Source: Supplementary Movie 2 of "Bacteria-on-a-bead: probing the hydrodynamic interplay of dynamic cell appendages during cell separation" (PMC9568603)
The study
The authors grow predivisional Caulobacter crescentus on polystyrene beads and film them to study the flagellum and pili around the time of cell separation. A predivisional cell has a stalked mother side, which is fixed to the bead by its holdfast, and a daughter side whose free pole carries one flagellum and pili.

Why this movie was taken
It is part of the optical-tweezers experiments. Wild-type cells (NA1000 hsfA+) are attached to a 3 µm bead in PYE medium, in a microfluidic chamber without flow. The laser trap holds the bead, not the cell. Single bright-field view, no fluorescent marker; the round object is the bead. The flagellum and pili are not labelled. Scale bar 2 µm. Such recordings were made at 50-100 Hz; the printed clock runs from 00:00 to 49:54, its units are not stated, and a reading in minutes and seconds does not fit the timescales given in the paper.

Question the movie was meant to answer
How do the trapped bead and the attached predivisional cell behave over time, and does their position or orientation change?

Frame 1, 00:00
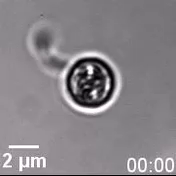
A predivisional *Caulobacter* is two future cells still sharing one envelope. The stalked mother half is glued to the bead by its adhesive holdfast, while the daughter half carries a flagellum and pili at its free pole. In this species, FtsZ-guided constriction narrows the envelope between the halves until they part, and the flagellar motor can already turn before that. Because the cell is tethered, thrust and torque that would propel a swimmer pass through the cell body and holdfast to the bead. The trap resists displacement of the bead but should restrain rotation of a near-spherical bead only weakly, so the experiment can ask whether the daughter's motor moves or turns the whole assembly.

At the start the two halves are still joined: a short segment emerges from the bead edge, and a broader, blurrier one continues from it at a marked angle. The narrow, bright junction between them fits a division site, and the bend suggests it may already be flexible, although a curved cell seen obliquely could look similar. The daughter half probably tilts out of the focal plane, which would explain its rounder outline. The stalk, holdfast and appendages are not resolved, and one frame cannot show whether the motor is turning.

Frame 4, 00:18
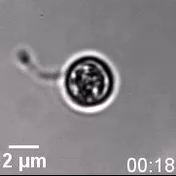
The bead and cell are turning together as one body, while the trap keeps the bead almost in place. The stalked half's attachment swings roughly 20-25° counterclockwise around the bead, and the bead's internal pattern changes with it, so the holdfast link is probably carrying the cell's motion to the bead rather than the cell pivoting on a fixed one. Little turns at first; most of the swing comes later in the interval.

The daughter half also sharpens and slims as it turns, so it is probably moving closer to the focal plane. This supports the idea that its earlier round outline came from tilt, and the motion is therefore three-dimensional. The bend between the halves persists but now looks more like a smooth curve, which weakens the case for reading the bright junction as a division site.

Thrust from an off-axis daughter flagellum could supply this torque, but one short swing could also be rotational Brownian motion. Continued turning in the same direction would favour the motor.

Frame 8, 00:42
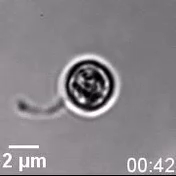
The assembly keeps turning in the same counterclockwise direction, as expected if the daughter's flagellar motor is driving it with thrust off to one side of the bead's centre. The stalked half's attachment swings another 40° or so at a fairly even pace. The daughter pole sweeps through a similar angle, and the bead's internal marks follow, so the holdfast link is holding firm and the cell and bead behave as one nearly rigid body. Some marks fade while others appear, so the bead is probably also rolling out of plane.

The bead shifts only about 0.3 µm, toward the side the cell sweeps to, so the trap holds position but allows rotation. Persistent turning weakens the Brownian explanation, though without clock units its speed cannot be tested against diffusion.

The cell now reads as one smooth crescent with no clear constriction. In *C. crescentus*, crescentin normally gives the body this curvature, so the bend noted earlier need not mark a flexible division site.

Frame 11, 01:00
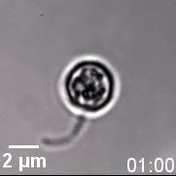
The assembly continues counterclockwise with no reversal, so a sustained torque now explains the motion better than random rotation. The stalked half's attachment swings about another 40° in even steps, making a little over a quarter turn since the start. Several marks inside the bead turn the same way and nearly keep pace, so the holdfast link still carries the motion to the bead, while the trap keeps its centre almost still.

The cell's curve offers a probable mechanism. The body is bent so that the daughter pole trails the attachment and points backward, several micrometres off the bead's centre. A flagellum pushing from that pole would turn the bead in the observed direction; a pulling one would oppose it. The motor also twists the body against its own spin, and in *Caulobacter* rosettes this counter-torque from as few as one motor can account for the turning of the whole aggregate (PMC7568532). It could contribute here if the daughter's axis tilts out of plane. The motor is probably in its pushing mode, although the flagellum is unseen and optical torque on the asymmetric cell remains possible.

The daughter pole loses its dark, swollen look, suggesting a modest change in tilt. No clear constriction or separation is visible.

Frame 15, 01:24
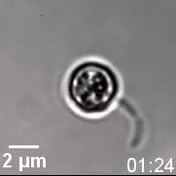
The assembly turns counterclockwise faster, and the daughter's flagellar motor remains the best explanation. The attachment swings about 80° in steps of nearly 20°, against roughly 13° for the same clock step before, bringing the total to about half a turn. A light trap that merely aligned the asymmetric cell should resist part of such a sweep, so simple optical alignment is now less likely, though steady optical torque is not excluded.

The daughter pole stays bent backward at nearly the same reach, so its apparent leverage has hardly changed; stronger thrust, lower drag or an out-of-plane change could explain the speeding up. A bright mark inside the bead turns as far as the cell, showing that the holdfast transmits the torque without visible slip. The bead drifts only about 0.25 µm.

A narrow kink between the halves reappears, reviving the division-site reading doubted earlier. Its return probably reflects the cell rolling into a better view, and the halves remain joined.

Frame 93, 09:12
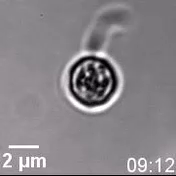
The motor-driven rotation has just reversed and recovered, the first sign that the drive itself can change sign. Over a little more than four net turns the assembly went mostly counterclockwise, at about 25-30° per clock step in its fast phases and about 15° in a slower one. From 06:54 to 07:18 it swung back clockwise by about 60°, and the bead's interior went back with the cell, so the holdfast held. A steady optical torque would not do this, and at the 50-100 Hz stated for such recordings rotational diffusion of a 3 µm bead should be only a few degrees per step. The flagellum probably switched briefly from pushing to pulling, as *C. crescentus* motors are known to do, although it is unseen.

Counterclockwise turning then resumed at only about 7-13° per clock step and built to 29-31° before slipping back near 25°. On the way the cell and the bead's internal marks came back almost exactly to their 00:42 and 01:24 views, so the same three-dimensional orientation returned without holdfast slip. The slow start at 00:00 may have been a similar recovery, but the preceding moments were not filmed.

The cell now blurs out of focus and the bead's shifts follow its angle, suggesting a tilted rotation axis. The narrow, kinked junction recurs, with no separation visible.

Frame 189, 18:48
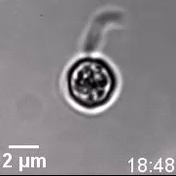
The motor-driven rotation has now backed up twice more, so switching of the daughter's motor between pushing and pulling looks increasingly likely. In about six net turns the assembly went mostly counterclockwise at 20-35° per clock step. After slowing to about 8-15° it swung clockwise by about 53° between 11:42 and 12:00, the bead's interior going with it, then turned counterclockwise again. The daughter was dark and swollen before this swing and lay flatter and sharper after it, so the retreat also changed the body's tilt rather than simply retracing its path.

The second retreat came at 18:42, a single clockwise jump of about 25° after steps of 31° and 9°, and the cell has since stood almost still. A bright mark inside the bead jumped back too while dimming, so cell and bead moved together, probably with some roll out of plane. Free swimming *C. crescentus* cells reverse when the motor switches (PMC4302598), and a pulling flagellum on this bent cell would turn it clockwise. The jump at 18:42 alone is short enough that another brief disturbance remains possible.

The cell is strongly blurred on one side of the bead and sharp on the opposite side in this turn, supporting a tilted axis. The sharp views show a narrow, kinked mid-cell junction, probably the division site, but the halves remain joined.

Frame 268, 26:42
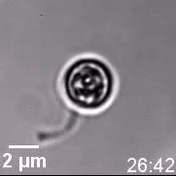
The daughter's motor has probably switched for a longer spell: between 24:00 and 24:30 the whole assembly turned clockwise by about 105°, far more than a wobble. Just before, it was turning counterclockwise at 33-34° per clock step; within two steps it was going back at 28°. The bead turned with the cell, and counterclockwise motion resumed at 27° per step by 24:42. A steady optical torque could not reverse the body so abruptly, which favours a flagellum that changed from pushing to pulling and back. The earlier stall at 18:48 lasted about five steps of only 1-9° before full speed returned. Overall the assembly gained about four and a half turns.

The reversal also changed the body's tilt. On the way in, the cell was strongly blurred near this part of the turn; coming back through the same angles it was sharp and nearly flat, while the bead's internal pattern changed. The whole body therefore rolled as it reversed, which can explain why the path no longer closes exactly, without needing a twist at the holdfast.

In the latest turn the attachment swings about 27-40° per clock step while the cell is tilted, then only about 9-15° as it comes into focus. The daughter, nearly end-on, briefly looked like a detached round body, but the cell is continuous again: the halves have not separated.

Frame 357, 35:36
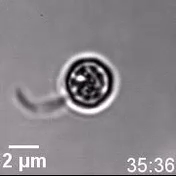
The daughter's motor has probably switched again. From 31:54 to 32:24 the counterclockwise turning gave way to a clockwise retreat of about 54°, with a short pause inside it, and the bead backed up with the cell. Turning then resumed at 23-29° per clock step, and the assembly still gained nearly six turns in all. Like the earlier reversals, this one began suddenly from a fast phase and lasted only a few steps, as a brief change from pushing to pulling would. The daughter pole kept its place behind the attachment throughout, so the body did not flip over; the torque did.

In the latest turn the attachment swings about 15-20° per clock step early and about 24-31° later. The daughter looked round and nearly end-on as this turn began, then lay flat and sharp on the opposite side of the bead, so the body's tilt still changes through a turn.

A bright bead mark stays roughly 50-65° behind the attachment, so the holdfast has probably not twisted.

A pale gap now parts the darker halves at the kink, probably the division site, though tilt could exaggerate it. The bend stays near 50-70° in focused views, so the joint still seems stiff and the halves remain together.

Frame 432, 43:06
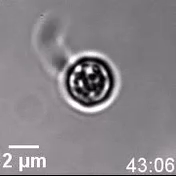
The rotation nearly stalled in this interval and then recovered. From 36:48 to 37:48 the attachment advanced only about 60° in eleven clock steps, at times just 1-5° per step, straight after a fast phase of 27-39°. The bead's internal marks hardly changed during the slowest part, so rolling out of plane had almost stopped too: this is a real near-halt of the body, not an effect of viewing angle. The motor may have paused, or its torque may have been balanced by contact with a nearby surface or by the trap; no clockwise run followed. The daughter was nearly end-on and small as the slow phase began, and lay flatter as turning picked up again.

The latest turn is counterclockwise without reversal, at about 23-36° per clock step and fastest in the blurred phase. The daughter pole still trails, consistent with a pushing flagellum. With the attachment at nearly the same angle as at 35:36, the daughter then lay flat and sharp but this time was blurred and foreshortened, sharpening only on the bead's far side. The rotation axis has therefore probably shifted, or the body has rolled. Faster turning when tilted could reflect lower drag, or uniform rotation seen in projection, without any change in motor output.

The mid-cell kink stays narrow and near 60° in focused views, implying a stiff joint; the halves remain together.

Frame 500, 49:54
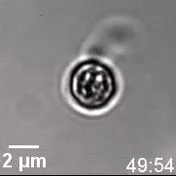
The bead and cell end the recording still turning counterclockwise, so the daughter's flagellar motor is probably still pushing. The assembly gained almost five turns since 43:06 with no reversal, most of them taking about 13 clock steps, the most regular stretch of turning so far. The daughter pole still trails.

Speed again goes with tilt. The attachment swung 31-38° per clock step around 48:24, when the cell was strongly blurred and foreshortened, then only about 10-19° through 49:36 as the body came into focus and lay flatter, and about 24-26° as it blurred once more at the end. At this scale inertia is negligible, so speed follows the immediate balance of torque and drag. A tilted body may meet less drag, or a steady turn about a tilted axis may only look uneven when seen from above; an uneven optical torque or drag from a nearby surface could also add to it.

Late in the arc a bright bead mark lags the attachment by about 40-57°, fitting a holdfast that still grips. Focused views keep the 50-70° bend, and the halves stay joined: the trap fixed the bead's position but not its orientation, and no separation was seen.

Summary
A predivisional *Caulobacter* joins a holdfast-anchored stalked half to a daughter half carrying a flagellum. Here the pair and its bead turned as one nearly rigid body. The likeliest driver is the daughter's motor: the daughter pole trails the attachment, well off the bead's centre, so a pushing flagellum would give counterclockwise torque, and the motor's counter-torque on the body may add to it. The flagellum is unseen.

The assembly made about 31 net counterclockwise turns, usually 12-14 frames each and up to 30 when turning was interrupted. It reversed five times: by about 60° at 06:54-07:18, 53° at 11:42-12:00, 25° at 18:42, 105° at 24:00-24:30 and 54° at 31:54-32:24. It nearly halted at 36:48-37:48, then turned without reversal to 49:54. Sudden two-way changes fit a wild-type motor switching between pushing and pulling.

Repeated blurring and sharpening shows that the body also tilted out of plane, and its tilt could change across a reversal. The bead's interior followed the cell forwards and backwards, so the holdfast probably did not slip. The halves stayed bent and joined.

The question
The movie answers this clearly for position and in-plane orientation. The trapped bead stays within about 0.35 µm of its mean place with no lasting drift, circling slightly with the cell, while bead and cell change orientation continually, mostly counterclockwise. Frames 00:00 to 01:24 show the turning start, 23:54 to 24:30 the longest reversal, and 09:12, 35:36 and 49:54 the cell at very different angles and tilts.

It answers only partly how they move in three dimensions, because tilt is inferred from focus. Alone it does not prove the motor is the cause. The companion movie of a ΔcheYII mutant, whose motor keeps one direction, helps: its bead also turns counterclockwise with the bent daughter trailing, slows, and no longer turns after the daughter swims off, although that bead carries other cells. The mutant bead made less than one turn, too short to test whether reversals are lost. The printed clock gives no calibrated speed, and the movie does not show separation.

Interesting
1. Reversals. Successive reversals begin about 50-80 frames apart, and most last four to six frames. Steady optical torque cannot produce them, and rotational diffusion of a 3 µm bead is too slow at the stated frame rates. Motor switching is therefore moderately to highly likely. A labelled flagellum would show it directly, and longer films of the non-switching mutant would test whether reversals vanish.

2. A near-halt. Around frames 369-379 the cell crept at a few degrees per frame while the bead's interior hardly changed, so the body truly slowed about every axis. A motor pause, a surface contact or a balance with optical torque could cause it. The slowing is certain, its cause is not. Varying trap power and height above the glass would separate these.

3. A stiff, strongly bent junction. The mid-cell bend stays near 60° in focused views from start to end, unchanged through reversals, with a pale gap at 35:36. Unstrained late predivisional cells elsewhere show an angle near 150° between the halves, a bend of about 30° that needs crescentin (PMC6581867), so this cell looks more bent, though the measurements differ and tilt distorts angles. Membrane and FtsZ labels, a crescentin mutant and filming through separation would test whether the joint softens.

